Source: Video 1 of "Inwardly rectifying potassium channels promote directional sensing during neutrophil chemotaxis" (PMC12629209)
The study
The authors ask what inwardly rectifying potassium (Kir) channels and membrane potential do in neutrophil migration, using zebrafish, primary human and mouse neutrophils and a human neutrophil-like cell line.

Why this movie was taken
It tests Kir drugs on primary human blood neutrophils crawling under agarose on a collagen IV-coated slide. Five transmitted-light panels, left to right: DMSO (vehicle); 40 mM BaCl2 (general Kir blocker); 40 mM KCl (shifts the potassium reversal potential); 50 µM VU590 (inhibitor of Kir1.1 and Kir7.1); 50 µM ML133 (Kir2 inhibitor). There is no fluorescent marker; coloured lines are the paths of tracked cells. The caption says circular cells are trapped in the gel and only cells spread on the plate were tracked. The attractant is fMLP in the caption but LTB4 in the methods and matching figure. The methods put its reservoir near the right edge of each well; the frames do not mark its direction. The printed clock runs from 0 to 52 min over 27 frames, about 2 min apart. Scale bar 100 µm.

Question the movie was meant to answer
How do cell movement and its direction compare between vehicle and each treatment?

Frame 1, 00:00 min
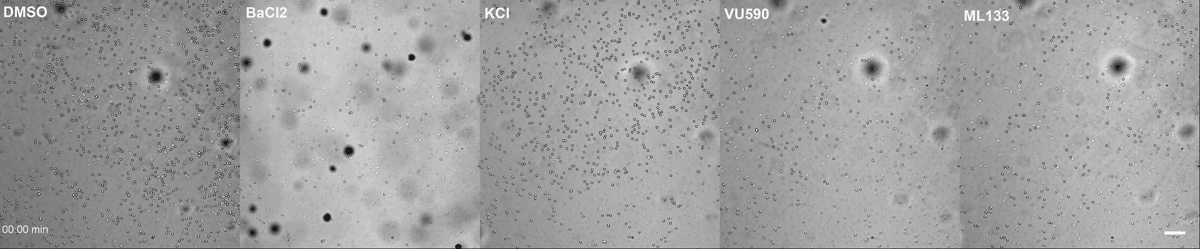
Human blood neutrophils lie between an agarose layer and collagen IV-coated glass, where they can crawl once they sense fMLP or LTB4. From other work, either attractant acts through Gi-coupled receptors: PI3K and Rac drive branched actin at the front, while RhoA and myosin contract the rear, and a gradient biases where the front forms. Kir channels pass potassium and help hold the membrane potential negative, near the potassium reversal potential. Barium plugs their pores, extra KCl makes that reversal potential less negative, and VU590 and ML133 narrow the test to Kir1.1/Kir7.1 and Kir2. The experiment therefore asks whether these channels, or the voltage they set, support crawling itself or its direction. At 40 mM, the salts also add ionic and osmotic load.

At time zero, no cell has a track yet, so neither speed nor direction can be judged. Some vehicle neutrophils are already pale, irregular or elongated, so they have probably spread on the collagen before the clock starts; pale cells also lie among the ringed ones under VU590 and ML133. Under BaCl2, the neutrophils are small and round with no resolvable leading edge, and their differing focus suggests that some sit at other heights, probably trapped in gel. The round dark bodies there, roughly 30-75 µm across, are far bigger than cells; they could be barium precipitate or bubbles. Cells are denser in DMSO and KCl than under VU590 or ML133, so migration must be compared per cell, not by crowding.

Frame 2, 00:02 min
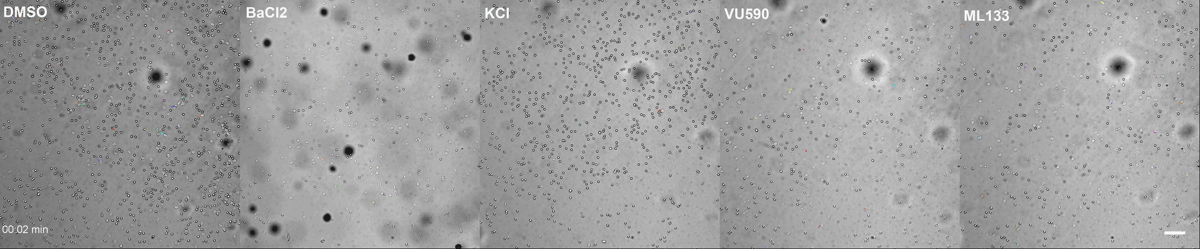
The vehicle neutrophils are crawling from the first interval: many tracked DMSO cells have already left marks about one cell length long, with pale, elongated cells at their ends. Polarity and grip on the collagen were therefore established at or before the start of the clock, although these marks are too short to show direction. Neutrophils in another under-agarose assay move at about 10-20 µm per minute (PMC5460230), so this first step is on the slow side of normal.

Under BaCl2, the neutrophils hardly move: those I can match stay within a fraction of a cell diameter of where they were, and none puts out a visible lamella. Barium may be blocking the Kir current needed for polarity, but attractant may not yet have arrived in that well, and osmotic stress or poor adhesion would look the same. One interval cannot separate these.

The first track marks fall mainly on paler, less sharply ringed cells. These are probably the ones spread on collagen, while many dark-ringed, circular neighbours are probably trapped in gel, so their stillness should not count as a drug effect. Under KCl, VU590 and ML133, most marks are shorter than in vehicle, too short to judge speed or direction.

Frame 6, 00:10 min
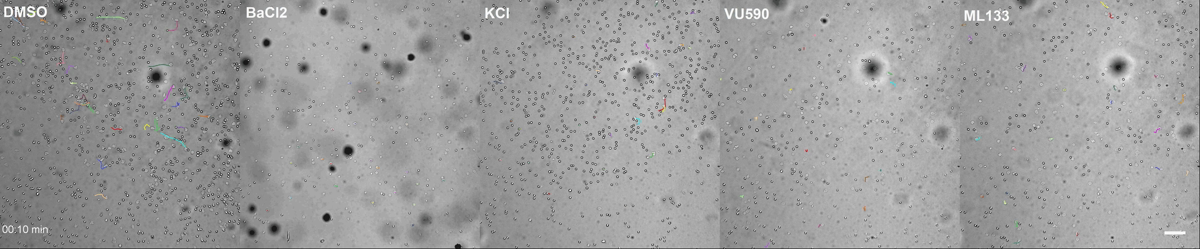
The vehicle neutrophils are crawling persistently and with a shared heading. The typical DMSO path now spans about 50 µm, and the longest, near the top and below the large dark body, reach about 150 µm. The top cell built its path over several consecutive intervals at up to about 20 µm per minute, within the range of another under-agarose assay (PMC5460230), so front actin assembly, rear contraction and adhesion turnover must be working together. Of about 20 cells clearly displaced since 2 minutes, 18 moved toward the reservoir side given in the methods. The trapped cells around them stay put, so flow does not carry them, and a gradient steering the front is the likeliest reason.

Under BaCl2, the tracked cells still stay within about one cell diameter, with no visible lamella. A late attractant now looks less likely, since DMSO cells moved in the same time, though each well has its own gradient. Under KCl, a few cells make moderate paths, one of them about 50 µm toward the reservoir side, so added salt does not stop all crawling, although BaCl2 carries a higher osmotic load. Most VU590 and ML133 paths span only about 25 µm, consistent with slower crawling through Kir inhibition, but off-target drug effects remain possible.

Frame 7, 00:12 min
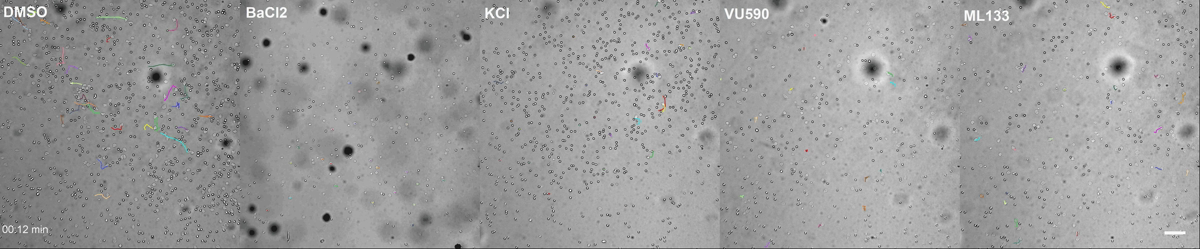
The vehicle neutrophils keep crawling, and most are still gaining ground. About 20 of the tracked DMSO cells lengthen their paths in these two minutes, including one to the left of the large dark body, and 14 of the 15 that move clearly do so toward the reservoir side. The cell near the top gains little after its fast run, so individual cells pause while the group advances. Such pauses would fit a front that briefly loses and rebuilds its Rac-driven actin or its grip on collagen, though the front cannot be resolved here.

Under BaCl2, the cells I can match, tracked and untracked, keep their positions and round outlines. A slow start is becoming a weaker explanation, and failure to polarise or adhere a stronger one. Whether Kir block, ionic stress or poor viability is responsible remains open, because a living but arrested neutrophil and a dying one could look alike at this resolution.

Two or three cells under KCl and about three under ML133 advance by roughly one cell length, while VU590 paths change little. These gains are too few to rank the treatments or compare direction with vehicle.

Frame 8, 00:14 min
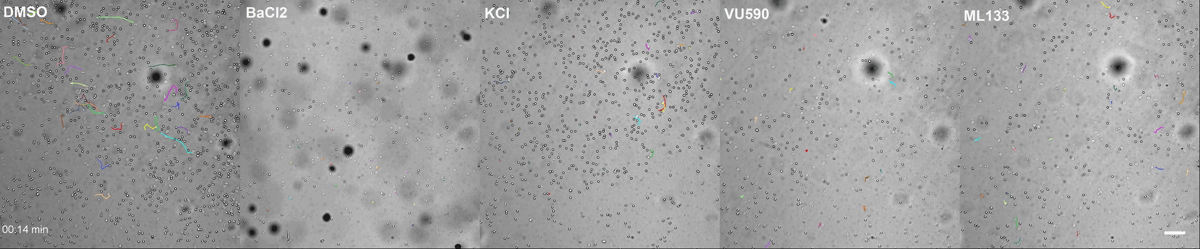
The vehicle neutrophils continue toward the reservoir side as a group. About half of the tracked DMSO cells lengthen their paths, and 10 of the 12 that move clearly do so in that direction. The cell near the top, which had nearly stalled, extends again by about 30 µm with a slight turn. Resuming along much the same heading suggests that it kept its front-rear polarity through the pause, or rebuilt its front on the same side, as a persistent gradient would favour. The repeated bias across many cells makes chemotaxis more credible than chance wandering.

Under BaCl2, tracked and untracked cells again keep their positions, with no visible spreading. The short marks on tracked cells do not lengthen, so they probably record jitter or small shape changes rather than sustained crawling.

Under KCl, one cell at the side far from the reservoir advances by nearly 30 µm toward it, and another gains about a cell length, so some neutrophils can still polarise in raised potassium. One VU590 path lengthens similarly, and ML133 paths gain little. These few cells cannot rank the treatments.

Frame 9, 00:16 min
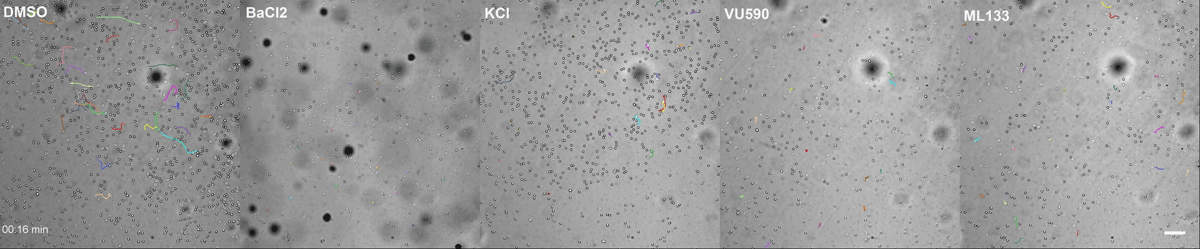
The vehicle neutrophils are still crawling, though fewer make large steps. About half of the tracked DMSO cells lengthen their paths, and seven of the eight that move clearly go toward the reservoir side. The cell near the top keeps its heading for a second interval, and around the large dark body the paths grow by short segments that continue earlier ones, several of them bending or doubling back. The gains are gradual, with a cell at the path's end, so they record real crawling at up to about 15 µm per minute. Turning without stopping suggests that these cells keep a working front but change where it forms.

Under BaCl2, tracked and untracked cells again hold their positions and round outlines, which extends the arrest but does not separate Kir block from salt stress or cell death.

Under KCl, gains are small, consistent with limited motility. VU590 and ML133 paths change little, so neither their speeds nor directions can yet be ranked.

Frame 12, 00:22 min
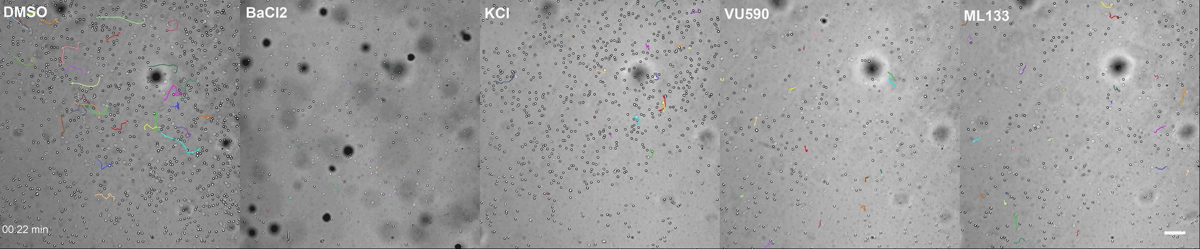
The vehicle neutrophils go on crawling but hold their heading less well. About two-thirds of the tracked DMSO cells lengthen their paths over these six minutes. In the left-hand group, one cell gains roughly 50 µm, first toward the reservoir side and then curving away, and the cell near the top nearly completes its run and begins to curl. Of 16 cells clearly displaced, 11 still move toward the reservoir side, a weaker bias than before. Curving by cells that remain mobile suggests a front that is being guided less strongly, as a flattening gradient or receptor desensitisation could cause.

Under BaCl2, neutrophils still keep their positions and round outlines, now 22 minutes in. A mere delay is increasingly unlikely, but Kir block, salt stress and death remain unseparated.

Under VU590, about three cells gain 10-20 µm, one of them mostly across the reservoir axis, so Kir1.1/Kir7.1 inhibition does not abolish motility. About five ML133 cells gain similar distances, whereas KCl cells have nearly stopped lengthening their paths. Limited crawling therefore persists in both inhibitors, but the gains are too small to judge direction.

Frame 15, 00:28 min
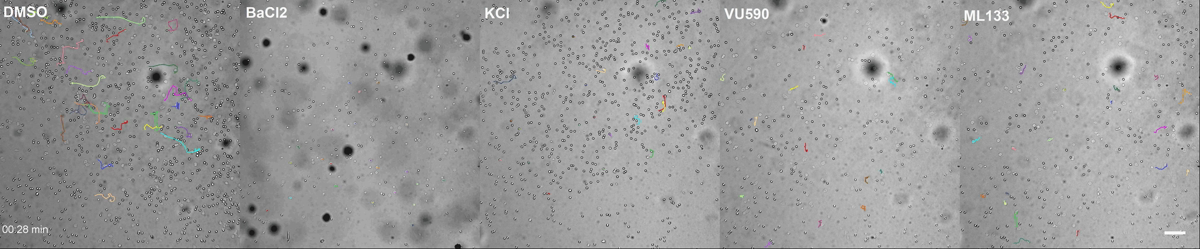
The vehicle neutrophils keep moving but now meander. About two-thirds of the tracked DMSO cells add to their paths over these six minutes, with curls and small loops at the ends of several long ones, while only about eight reach at least 10 µm further from their starting area. Among 20 cells clearly displaced, about half move toward the reservoir side and half away, so the earlier shared heading is lost. Crawling without direction would fit a flattened gradient, desensitised receptors or cells that have reached a zone of high attractant; in another under-agarose assay, neutrophils at the top of a surface-bound peptide gradient also switch to slow, random paths around an end point (PMC5460230).

Under BaCl2, tracked and untracked cells keep their positions and round outlines. None visibly swells or bursts, which weakens gross osmotic lysis as an explanation but does not exclude quieter death or salt stress.

About three VU590 cells gain roughly a cell length each, and one or two ML133 cells somewhat more, while KCl paths barely change. Slow residual motility therefore continues under both inhibitors, with too few cells to judge direction.

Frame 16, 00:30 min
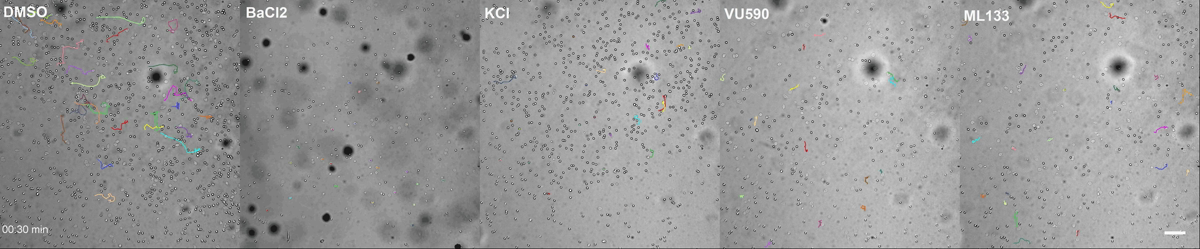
The vehicle neutrophils are slowing further and hardly extend their range. Around a third of the tracked DMSO cells add short segments over these two minutes, mostly small turns close to where they already were, so path growth is well below its rate at 10-14 minutes. Fronts must still form in the cells that turn, but they no longer carry them far.

Under BaCl2, tracked and untracked cells again hold their positions and round outlines, and their spacing is unchanged. With so little shared drift, flow is not carrying these cells along. Their stillness does not prove adhesion, however, because agarose could pin rounded cells that never gripped the collagen. Failed polarity from Kir block, salt stress and death therefore all remain possible.

Two VU590 neutrophils each advance by about 10 µm along their existing headings, so they keep polarity through this interval. KCl and ML133 paths show no clear gain. With vehicle cells slowing too, the difference between vehicle and the inhibitors is narrowing, and this interval alone cannot show a treatment effect.

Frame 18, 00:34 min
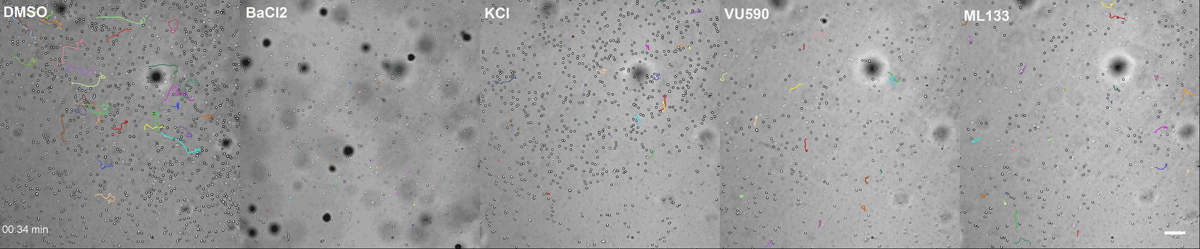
The vehicle neutrophils still turn and crawl locally without going far. Over these four minutes more than a third of the tracked DMSO cells add to their paths, yet hardly any reaches beyond the area already covered. This is slow meandering rather than a complete stop: the cells can still form fronts but do not hold one heading.

Three VU590 neutrophils advance at about the same time, each by roughly 10-15 µm and mostly within the first two minutes. One left of the large dark body keeps its oblique heading toward the reservoir side, one at the far edge does likewise, and one lower in the field moves across that axis. These cells can therefore still assemble a front and hold a heading, at least briefly, with Kir1.1/Kir7.1 inhibited. Incomplete block or other potassium channels may be compensating, but three cells cannot show preserved chemotaxis.

Under BaCl2, neutrophils remain round and in place, so there is no sign of late recovery. One ML133 cell near the top gains a little toward the reservoir side, and KCl paths do not grow.

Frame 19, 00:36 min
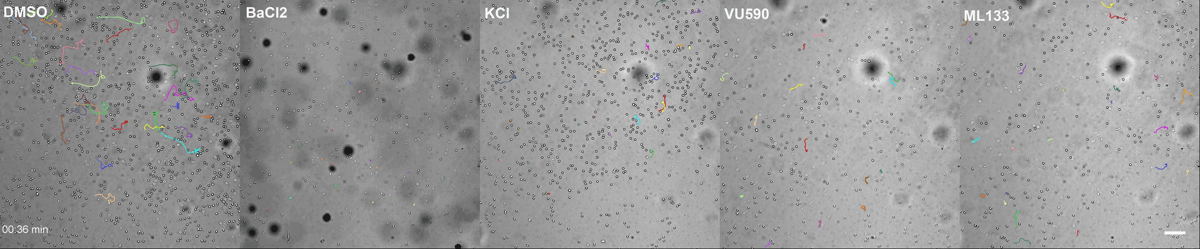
The vehicle neutrophils make almost no headway over these two minutes. A handful of tracked DMSO cells add short segments, including turns in the upper-left group, but none reaches clearly beyond its earlier range, so what remains is weak local motility. The VU590 cells that had advanced just before now add nothing measurable, so their crawling was brief. They may have lost their fronts or their grip on collagen, but a lost track would look the same.

Under BaCl2, tracked and untracked neutrophils keep their positions, spacing and round outlines, and their marks do not lengthen. The panel darkens evenly, which is illumination rather than a cell response. No cell visibly spreads, so the arrest still shows no recovery, and Kir block, salt stress and death remain unseparated.

KCl and ML133 paths keep essentially the same endpoints. With vehicle cells nearly static in net terms too, this interval adds little on relative speed or direction; the comparison still rests on the earlier DMSO movement.

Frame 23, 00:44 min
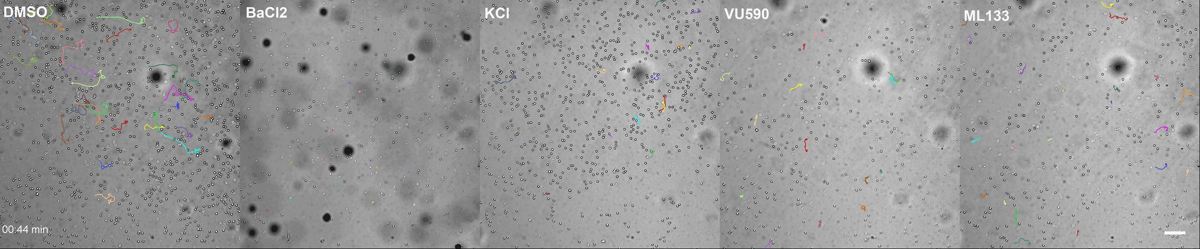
The vehicle neutrophils keep up a low level of local crawling while the other conditions are almost still. Over these eight minutes roughly a third of the tracked DMSO cells add short segments, mostly loops around where they already were, and one near the upper-left dark body reaches about a cell length further. These cells have not switched off motility; they have lost speed and persistence. Receptor desensitisation or a flattened gradient could do this. Tracks that simply ended could explain only those paths that have stopped growing.

Under BaCl2, cells keep their spacing and round outlines. Cells and dark bodies shift together by no more than about 2 µm between frames, which is field jitter rather than crawling. This supports reading the short BaCl2 marks as jitter. Prolonged arrest without spreading still fits Kir block, salt stress or death.

KCl, VU590 and ML133 paths gain nothing measurable, so the few cells that had been crawling there have now stopped or are no longer tracked.

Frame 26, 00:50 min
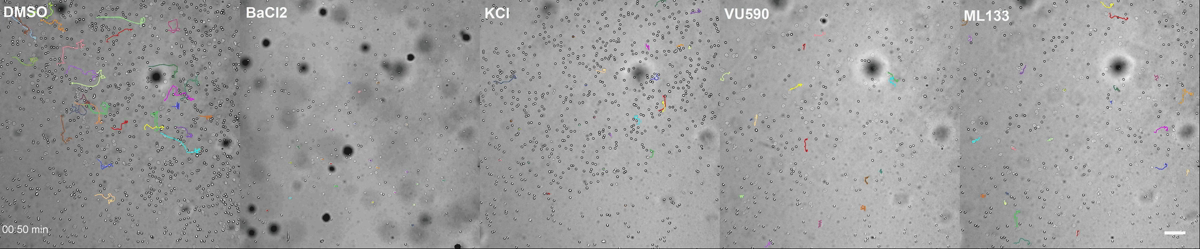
The vehicle neutrophils are close to a stop, but a few still move. Among the upper-left DMSO cells, one advances by about 10 µm and two others add small turns, while the remaining paths keep their shapes and endpoints. Weak fronts therefore persist in some vehicle cells almost to the end, although no front can be resolved and some of the static paths may belong to lost tracks.

Under BaCl2, tracked and untracked cells keep their round outlines and mutual spacing, and none spreads. Nearly an hour without recovery makes a sustained block of polarity or adhesion plausible, but salt stress and death still fit.

KCl, VU590 and ML133 paths stay short and unchanged. The accumulated paths therefore still suggest most crawling in vehicle, limited crawling in these three, and essentially none under BaCl2. The vehicle paths share a heading toward the reservoir side, whereas the treated paths are short and more varied, so a loss of gradient sensing cannot be told apart from simply moving less.

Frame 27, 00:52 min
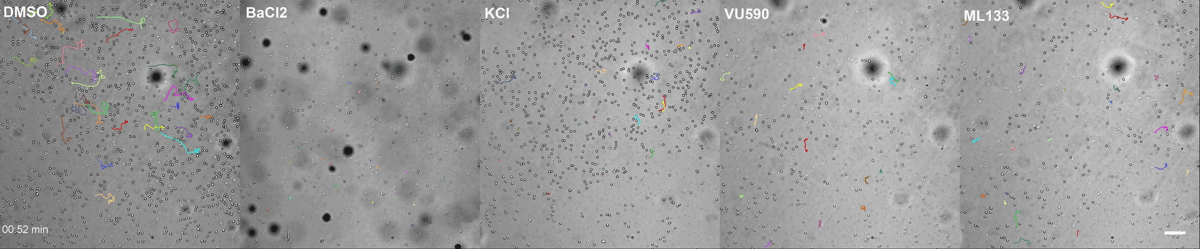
Neutrophils make no measurable net progress in any condition over the last two minutes. Vehicle crawling has therefore faded step by step, from directed runs through meandering to near stillness.

Under BaCl2, tracked and untracked cells keep their positions, spacing and round outlines, so no recovery appears within 52 minutes. Limited crawling under KCl makes a simple effect of added salt or a shifted potassium reversal potential less able to explain the full arrest. That leaves Kir block plausible, but barium's higher osmotic load, its other targets and cell death remain open.

Overall, the accumulated paths show reduced crawling with every treatment, most strongly BaCl2: a typical DMSO path spans about 90 µm, against roughly 35-45 µm under KCl, VU590 and ML133 and about one cell diameter under BaCl2. Nearly all DMSO cells that were clearly displaced ended toward the reservoir side. Under VU590 and ML133 most did too, but over shorter distances and less in line with that axis, and under KCl only about half did. With so few treated cells travelling far, the movie cannot isolate a defect in gradient sensing from this loss of movement.

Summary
Neutrophils crawl under agarose by pushing an actin-rich front forward and contracting the rear. A gradient biases where the front forms, and Kir channels help set the membrane potential during this process. Some vehicle cells were already spread at 0 min and crawled from the first interval. By 10 min a typical DMSO path spanned about 50 µm and the longest about 150 µm, and until about 16 min most clear steps pointed toward the reservoir side. From 16 to 28 min the cells kept moving but curved and looped, and the shared heading was lost. Afterwards local crawling faded gradually, with a few cells still turning at 44-50 min.

Under BaCl2, the neutrophils I could match stayed round and in place for all 52 min. Under KCl, a few cells made paths, mostly by 16 min, one of them about 100 µm long. Under VU590 and ML133, short paths grew slowly until about 34 min. Fronts, voltage and channel activity were not visible, so their roles are inferred.

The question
Movement is answered fairly well. Final paths spanned about 90 µm in DMSO, roughly 35-45 µm under KCl, VU590 and ML133, and about one cell diameter under BaCl2. The 10, 22 and 52 min frames show this best. The three intermediate treatments overlap and cannot be ranked reliably.

Direction is answered only in part. Nearly all clearly displaced DMSO cells ended toward the reservoir side, while trapped cells did not drift, which fits chemotaxis, although the frames do not mark the gradient and there is no gradient-free well. VU590 and ML133 cells leaned the same way less strongly, and KCl cells showed no clear bias, but they were few and moved little. The movie supports reduced crawling, consistent with a Kir role, but cannot separate gradient sensing from motility, or Kir block from salt stress, off-target effects or death.

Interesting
1. Vehicle neutrophils lose direction before they lose motility: steps are biased until about 16 min, close to random by 22-28 min, and only then do they nearly stop. Receptor desensitisation, a flattened gradient or arrival at high attractant could each cause this; in another under-agarose assay, cells at the top of a surface-bound peptide gradient also turn slow and random (PMC5460230). Confidence in the order is moderate to high; the cause is unknown. Imaging a dye gradient, adding fresh attractant and a uniform-attractant control would test it.

2. BaCl2 arrests neutrophils more completely than equimolar KCl. Barium may therefore act beyond a shift in potassium reversal potential, through channel block, other targets, divalent load or toxicity. Confidence in the difference is moderate to high, since untracked cells are also still. Voltage dyes, osmolarity- and divalent-matched controls, viability staining and washout would separate these.

3. Some neutrophils still crawl under VU590 or ML133, with three VU590 cells advancing as late as 30-34 min, after KCl cells have stopped. Cells may differ in channel expression or compensate with other potassium channels, or the block may be incomplete. Confidence in the late movement is moderate. Dose series, combined inhibitors, and knockouts with single-cell voltage imaging would test this.

